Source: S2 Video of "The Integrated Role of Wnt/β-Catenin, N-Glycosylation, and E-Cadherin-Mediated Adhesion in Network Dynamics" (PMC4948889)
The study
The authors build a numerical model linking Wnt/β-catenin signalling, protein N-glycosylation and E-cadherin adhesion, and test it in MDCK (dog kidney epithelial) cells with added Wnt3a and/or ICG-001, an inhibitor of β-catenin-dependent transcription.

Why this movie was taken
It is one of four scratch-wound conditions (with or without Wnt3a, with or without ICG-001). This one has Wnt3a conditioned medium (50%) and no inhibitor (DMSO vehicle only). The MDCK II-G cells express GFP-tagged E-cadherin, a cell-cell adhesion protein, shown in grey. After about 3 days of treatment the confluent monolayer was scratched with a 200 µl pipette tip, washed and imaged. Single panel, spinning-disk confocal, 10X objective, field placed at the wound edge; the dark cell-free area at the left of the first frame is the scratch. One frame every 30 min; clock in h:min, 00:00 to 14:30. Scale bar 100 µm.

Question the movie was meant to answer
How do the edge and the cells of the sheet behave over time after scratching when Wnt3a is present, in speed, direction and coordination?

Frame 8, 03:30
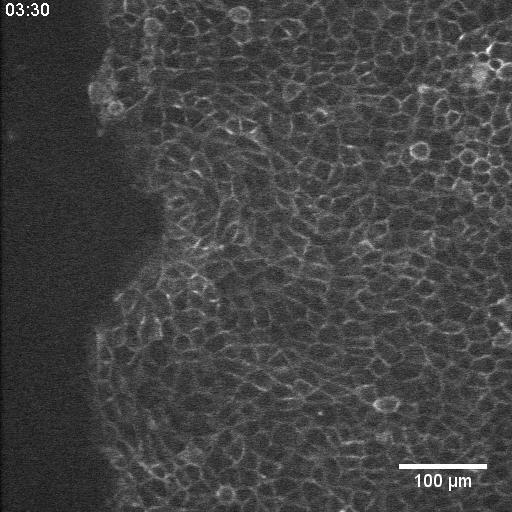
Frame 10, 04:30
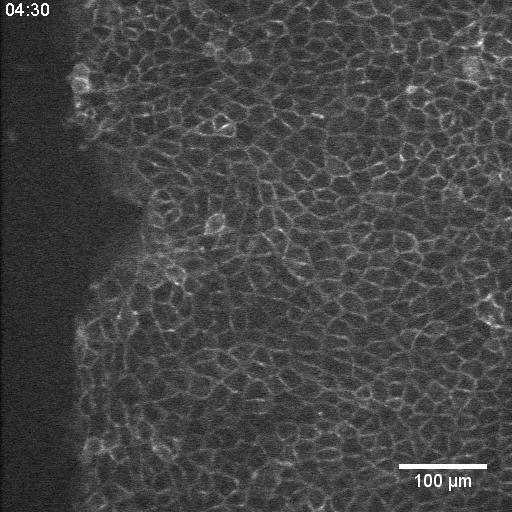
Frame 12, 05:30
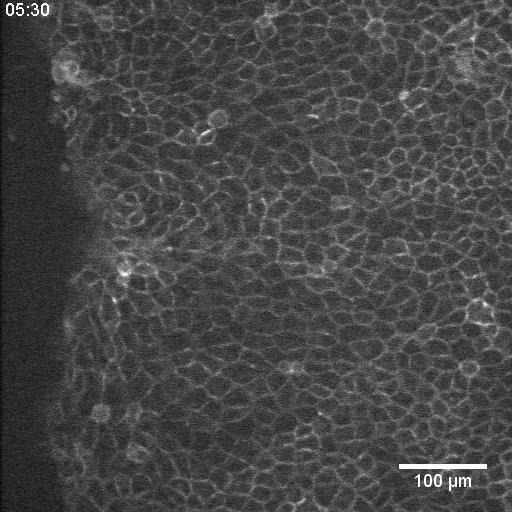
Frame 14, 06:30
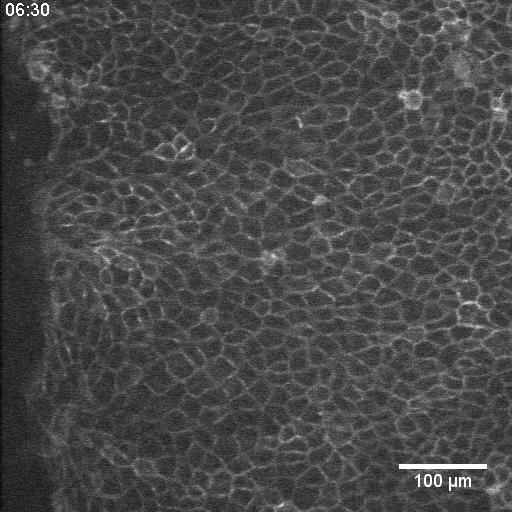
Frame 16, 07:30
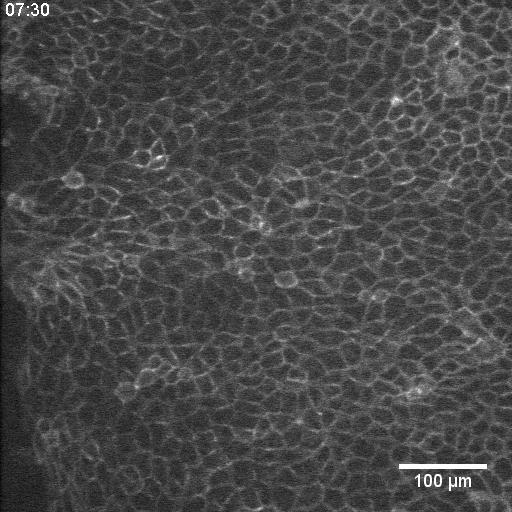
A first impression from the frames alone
The bay catches up, passes its immediate neighbours, and may be squeezed forward by its converging flanks. Seen: the concave margin flattens by about 06:30 and becomes locally convex by 07:30 without a clear slowing. Cells behind it are narrow and elongated along the direction of advance, and cells on both flanks point toward one focus, which becomes a curved fan by 08:30. The seam at the bay apex already held convergent, bright junctions hours earlier. Established: tension along a concave edge should fall as the edge flattens, so it does not easily explain an overshoot. Inference: two lobes spreading sideways could narrow the seam between them and extend it forward, a form of convergent extension. This differs from both purse-string closure and a local leader cell. All three remain possible because neither actin nor force is shown.

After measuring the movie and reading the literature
A lagging wound bay stretches and overtakes neighbours
In one bay of one healing scratch (1 of 4 movies), the lagging part of the cell sheet sped up and passed the edge right beside it by about 25 µm while the tissue behind it narrowed sideways and stretched forwards; what force drove this was not tested.

A scratched MDCK sheet in Wnt3a medium starts with two bulging lobes and a bay between them. The first reader said the bay catches up, overtakes its immediate neighbours, and may be squeezed forward by its flanks. Force and cause cannot be tested in this movie, and neighbour exchange could not be counted. What follows is one bay in one movie.

The overtaking is real but local. The margin was about 70 px (80 µm) behind both flanks at 03:30, nearly level at 06:00, and 23 px (26 µm) ahead of the lower flank at 07:00. It also passed the former tip of the upper lobe, but not the edge further up, which had already reached the field border. The leading plateau was about 145 µm wide, then left the field. The bay ran at about 60 µm/h from 05:00 to 06:00 while the flanks fell to 14-24 µm/h, so flank stalling is half of the story.

Velocity maps, checked by a synthetic squeeze and a tracked cell pair, show the seam narrowing at about 0.15 per hour and mostly stretching forward while the lobes on average widen. Central seam patches became about 1.4 times longer and 0.6-0.65 times as wide. Between 04:30 and 07:00 tissue 215 µm back moved alike in bay and flanks; 50-60 of the 86 µm relative gain came from stretch and the rest from the margin outrunning the tissue. From 03:30 the split is about half and half.

"Convergent extension" fits the tissue shape; for the cells it is undecided. Cell elongation rose about as much as the tissue strain by a Fourier measure, so stretching may suffice, but that measure is noisy and under-reads, and segmentation gave a smaller rise.

Narrowing at 03:00-03:30 preceded the speed gain, which suits a squeeze, but it faded at 04:00-04:30, and edge cells pulling forward would narrow the tissue equally. I favour curvature-driven catch-up followed by a broad collective pull. A single leader or a purse string alone fits poorly.

No bay in the other three movies (0 of about 5) passes both neighbours, though in most the lobes leave the field first. About three of these narrow and two widen. Nothing links this to Wnt3a.

The paper plots only averaged speed, correlation length and angle. Faster concave edges and halted lobes are known, as is extension-contraction in large gaps. The step past level, seen once, is what remains.

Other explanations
1. Lobes squeeze the seam forward (the reader's idea). For: lobes widen while the seam narrows, velocities converge (about +6 and -13 µm/h), and narrowing at frames 7-8 comes before the speed gain. Against: narrowing nearly vanishes at frames 9-10; a forward pull gives the same strain; other bays narrow without a visible overshoot of both sides. The deciding test (stress or traction maps) cannot be run here. About 0.15-0.2. 2. Single crawling leader. Against: a 145 µm plateau leads and tissue 100 µm back moves 84 µm against 45-56. For: lamellae are visible at the upper bay. About 0.05 as whole cause. 3. Purse string alone. For: concave edges move faster. Against: margin still 41-63 µm/h as it flattens and turns convex; no actin label. About 0.05 alone, plausible as the start. 4. Notch filling by meeting fronts. Explains the fast apex and a third to a half of the gain, not the stretch. About 0.1. 5. Artefact: excluded for crossing the lower flank; overshoot size is truncated, and the upper comparison depends on which rows are taken.

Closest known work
Nearest: PMC4510701 (opened in passages): MDCK and fly gaps; concave tissue edges move faster, prominent regions halt until neighbouring bays reach their level, and wound edges show the same actin pattern. Same: fast bay, stalled lobes. Left as new: the bay going past level, once, with measured narrowing and stretch behind it. PMC13404738 (opened in passages): convergent-extension-like extension-contraction with cell elongation and intercalation in mm-scale closure of MEC1 cells, attributed to growth; differs in whole circular gap and cell type. PMC6110746 (opened in passages): raised force 2-6 rows behind future MDCK leaders; no bay geometry. PMC12527913 (opened in passages): crawling at convex, purse string at concave edges. PMC10482382 (abstract only): curvature switches crawling and cable modes.

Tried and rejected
Watershed segmentation for cell shape and neighbour exchange: the overlay shows merged and split cells in the narrow seam, so T1 counts were not possible; its smaller elongation rise is reported as evidence against full cell stretching. Speck tracking near the scale bar latched onto cells; wound debris was used for drift. Strain after frame 15 discarded because the margin leaves the field. Front masks of other movies near the field edge are unreliable and were read with the images.

